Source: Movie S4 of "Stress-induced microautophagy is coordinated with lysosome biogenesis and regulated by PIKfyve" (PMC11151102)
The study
The authors treat cultured human MCF10A breast epithelial cells with ionophores that stress lysosomes without rupturing them, and test how lysosome turnover and lysosome biogenesis respond and whether the lipid kinase PIKfyve is involved.

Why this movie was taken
It is part of the tests on TFEB, a transcription factor for lysosome biogenesis genes. The cells express TFEB-GFP (green), which shows where TFEB is in the cell. Five panels side by side, labelled from left to right: Monensin (a sodium-proton ionophore), Monensin + ConA (Concanamycin A, a v-ATPase inhibitor), Monensin + AP (Apilimod, a PIKfyve inhibitor), ConA alone, and AP alone. Widefield epifluorescence time-lapse of live cells at 37°C, started immediately after treatment; five frames 10 min apart, with a printed clock running from 0 to 40 min. No scale bar is visible in the frames. There is no untreated panel.

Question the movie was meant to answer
Does the distribution of TFEB-GFP between nucleus and cytoplasm change over time under each treatment, and does either inhibitor make a difference?

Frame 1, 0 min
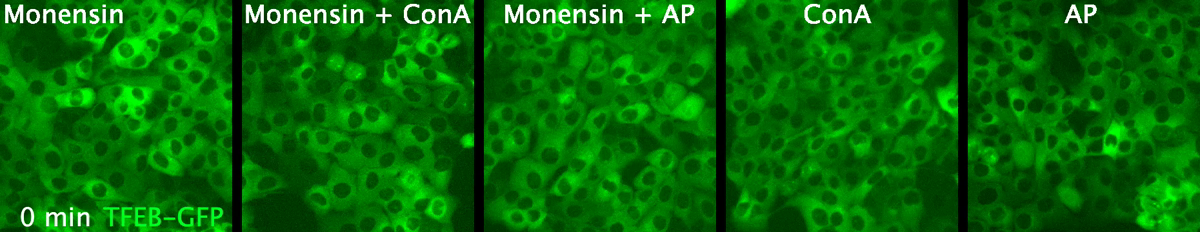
In all five groups of MCF10A cells, TFEB is held in the cytoplasm at the start: nuclei are dark ovals inside TFEB-GFP-filled cytoplasm, so the lysosome-biogenesis programme is probably mostly off. From other work, in fed cells Rag GTPases bring TFEB to the lysosome surface, where mTORC1 phosphorylates it; 14-3-3 proteins then bind it and keep it out of the nucleus. When lysosomes are stressed, TFEB loses these phosphates and enters the nucleus to activate lysosomal and autophagy genes.

Monensin swaps protons for sodium across membranes, disturbing lysosomal pH and osmotic balance. In other cells this drives the v-ATPase to recruit ATG16L1, which attaches ATG8 proteins to the lysosome; these can draw away FLCN-FNIP, the Rag regulator TFEB needs for its phosphorylation. ConA blocks the v-ATPase, while apilimod stops PIKfyve making PI(3,5)P2, so the combinations test whether either is needed, and the single drugs test whether each moves TFEB by itself.

Cells differ widely in brightness, probably from unequal expression, so the nucleus-to-cytoplasm contrast within each cell is the useful readout. A few bright cells in monensin + AP lack a clear dark nucleus; they may be rounded or dividing, with out-of-focus cytoplasm masking it, rather than early responders.

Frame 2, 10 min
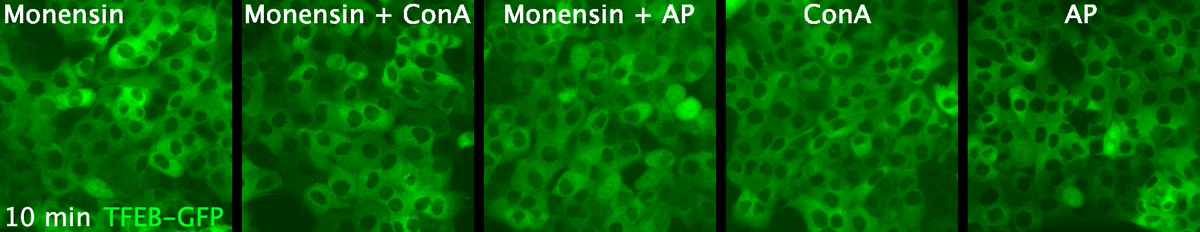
TFEB has not yet clearly entered the nucleus in any group. Nuclei given monensin look a little less dark against their cytoplasm (about 0.7 of its signal, from about 0.65), but monensin + ConA nuclei change as much, and the cytoplasm has dimmed and softened everywhere while the nuclear signal is nearly unchanged. Defocus or bleaching could therefore explain the small shift in monensin + AP as well as a first trickle of import. Probably most TFEB still carries its mTORC1 phosphates and stays bound to 14-3-3, because the lysosome must first register the stress and phosphatases must then act.

Nuclei under ConA or AP alone still exclude TFEB, so neither drug releases it within 10 min.

A few cells lose their dark nucleus completely, with TFEB filling the whole cell: one under monensin, two under monensin + AP and the brightest cell under AP. This is probably nuclear-envelope breakdown at entry into mitosis rather than import, because no filled nucleus with an outline appears. The two bright neighbours in monensin + AP were angular at 0 min and have now rounded up, which also fits mitosis, although stress or loosened adhesion could do the same.

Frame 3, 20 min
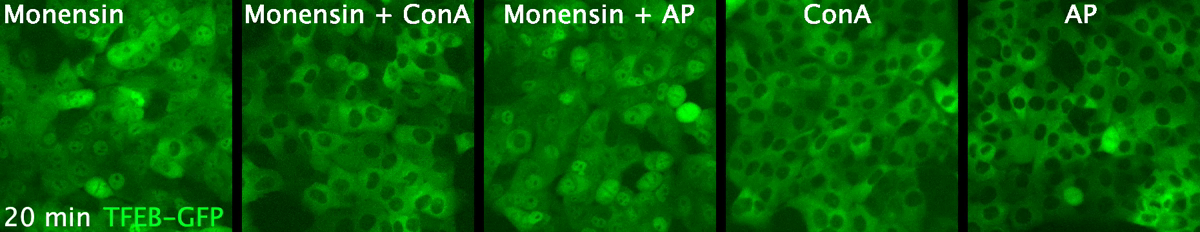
TFEB has now moved into the nucleus in many cells given monensin, with or without apilimod. Nuclei that were dark at 10 min match or outshine their cytoplasm in roughly half the monensin cells and about 70% of the monensin + AP cells, and small dark spots stand out inside them, most likely nucleoli that TFEB does not enter. These spots show that the signal is nuclear rather than out-of-focus cytoplasm.

With ConA added, monensin leaves most nuclei dark, so the response largely needs an active v-ATPase; the block is not complete, as at least one small cell there has filled its nucleus around dark nucleoli. ConA may block the v-ATPase–ATG16L1 step that would lead to FLCN capture, or may remove the proton gradient monensin exchanges against; this frame cannot separate the two. Monensin does not need PIKfyve activity to drive import if apilimod is working. AP-only and ConA-only nuclei are still mostly dark.

Several rounded cells now carry a dark band across their middle, in monensin + AP and in one cell given monensin alone. This is most likely a metaphase chromosome plate, which excludes TFEB, so these cells are dividing.

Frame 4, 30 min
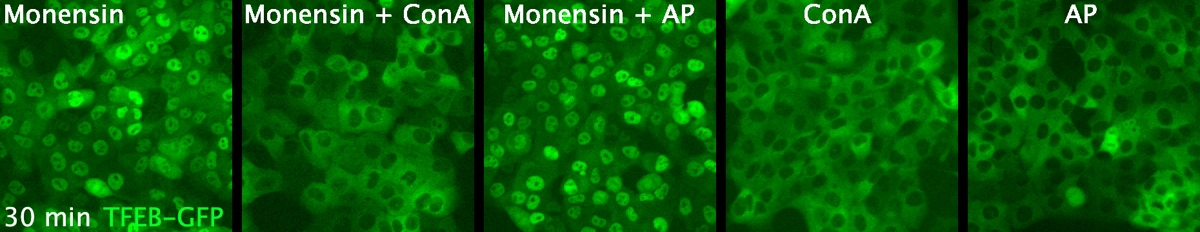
TFEB now accumulates in the nucleus of nearly every cell given monensin, with or without apilimod. Nuclei that only matched or slightly exceeded their cytoplasm at 20 min now outshine it by about 30–40%, with nucleoli still dark. The nuclear signal rises while the cytoplasm dims in the same cells, so TFEB is mostly being relocated rather than newly made, although sharper focus may exaggerate the contrast. Probably most TFEB has lost the phosphates that bind 14-3-3 and, from other work, also promote CRM1 export [PMC6098152], so import continues while export weakens.

Apilimod does not visibly weaken the response. Monensin + ConA cells still have mostly dark nuclei, which makes a short delay less likely. There, a pair of small round cells, probably sisters just out of mitosis, now show nuclei darker than their cytoplasm, so these newly formed nuclei exclude TFEB.

ConA alone leaves TFEB cytoplasmic, and so does AP in most cells. Beside the brightest AP cell, however, two dark nuclei have turned brighter than nearby cytoplasm around dark nucleoli, so losing PIKfyve activity may release TFEB slowly in a few cells.

Division proceeds: the brightest rounded monensin + AP cell has become two, its partner has elongated, and the brightest AP cell has two parallel dark bands, probably separated chromosome sets.

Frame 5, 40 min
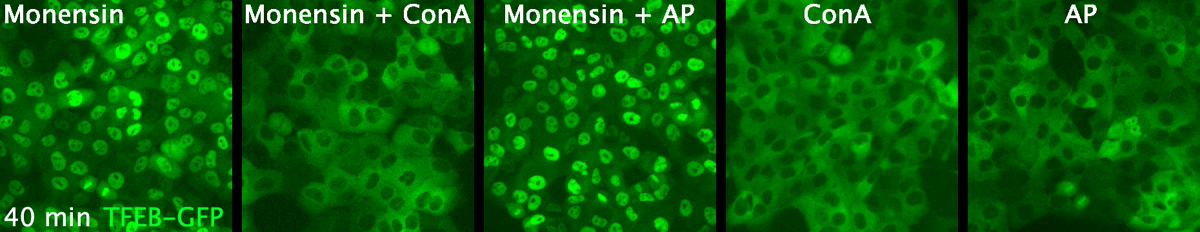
Given monensin, with or without apilimod, the cells hold TFEB in the nucleus and still add to it, but this mostly strengthens the 30 min state: nuclei now outshine their surroundings by about 50%. Import therefore still outpaces export.

Several rounded monensin + AP cells have finished dividing, including both bright neighbours, and so has one cell given monensin alone. Their daughters hold TFEB in small, compact, sometimes bar-shaped nuclei. TFEB was excluded from the chromosome plates earlier, so it probably enters as the nuclear envelope re-forms, although binding to still-condensed chromatin could contribute. Apilimod blocks neither their exit from mitosis nor TFEB capture afterwards. In AP alone a round cell also becomes two daughters with bright central bars, so capture at mitotic exit may not need monensin. The sister pair under monensin + ConA instead excludes TFEB more strongly than at 30 min.

The two responding nuclei beside the brightest AP cell now clearly outshine their cytoplasm, and a few others in that field are losing their dark contrast around visible nucleoli. Most AP nuclei stay dark, as do most under ConA or monensin + ConA. Through 40 min, monensin's strong effect thus largely needs v-ATPase activity and is not prevented by apilimod, while apilimod itself produces a weak, patchy release.

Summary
MCF10A cells keep TFEB in the cytoplasm until lysosomal stress releases it to the nucleus, where it can activate lysosome-biogenesis genes. From other work, mTORC1 phosphorylation and 14-3-3 binding hold it back, and loss of the Rag regulator FLCN-FNIP lifts that phosphorylation. At 0 min nuclei excluded TFEB in all five groups. At 10 min no group showed import that could be told from softer focus. By 20 min about half the monensin nuclei and 70% of the monensin + AP nuclei matched or exceeded their cytoplasm, with dark nucleoli showing that the signal was truly nuclear. By 30 min nearly all did so as the cytoplasm dimmed, and by 40 min they outshone it by about 50%. Relocation of existing TFEB explains this better than synthesis. Monensin + ConA and ConA cells kept mostly dark nuclei; so did AP cells, except a few whose nuclei filled at 30–40 min. Monensin probably acts through a v-ATPase–ATG16L1 step that lets ATG8 proteins capture FLCN-FNIP [PMC11361636]. This movie shows neither protein, but in the study's companion movie cells lacking ATG5, needed to attach ATG8 proteins, keep TFEB mostly out of the nucleus under monensin.

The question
Yes: monensin moves TFEB from cytoplasm to nucleus, as the 20, 30 and 40 min frames show against 0 min. ConA largely prevents this, with rare exceptions; apilimod does not. ConA alone causes no clear shift, and AP alone moves TFEB in a small minority by 40 min. The movie answers clearly for these fields, but partly for mechanism. ConA's effect shows a need for v-ATPase activity, without separating signalling from loss of the proton gradient. Apilimod's failure to block argues that PIKfyve is dispensable only if the drug was working; the few AP responders hint that it was, without proving it. Each condition has one field, there is no untreated panel, and ConA might delay rather than abolish entry.

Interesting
First, apilimod alone fills a few nuclei by 30–40 min: two neighbours go from darker to much brighter than nearby cytoplasm. In other work PIKfyve inhibition weakens Rag-dependent mTORC1 phosphorylation of TFEB, leaving the phosphatase PPP2 to dominate [PMC11864659]. This could be a slower route than monensin's. Confidence is high for the two nuclei, low for the cause; a longer recording with vehicle and several apilimod doses would test it.

Second, daughters differ by treatment. Those born under monensin, monensin + AP and AP alone hold TFEB in compact nuclei at 40 min, while a sister pair under monensin + ConA forms nuclei that exclude it by 30–40 min. The AP daughters may simply be at an earlier stage, when TFEB enters with the re-forming envelope before export resumes. Confidence is moderate for division and low for a treatment effect; untreated cells with labelled histone and nuclear envelope would test it.

Third, monensin cells almost all respond by 30 min despite very different TFEB-GFP levels, suggesting a shared upstream trigger rather than limits set by TFEB abundance. The delay itself is not fixed: in the companion movie many nuclei have already lost contrast by 10 min under monensin alone, so the slightly higher monensin + AP values here do not show that apilimod hastens entry. Confidence is moderate; imaging lysosomal pH, ATG8 proteins and FLCN alongside TFEB every minute would show which changes first.

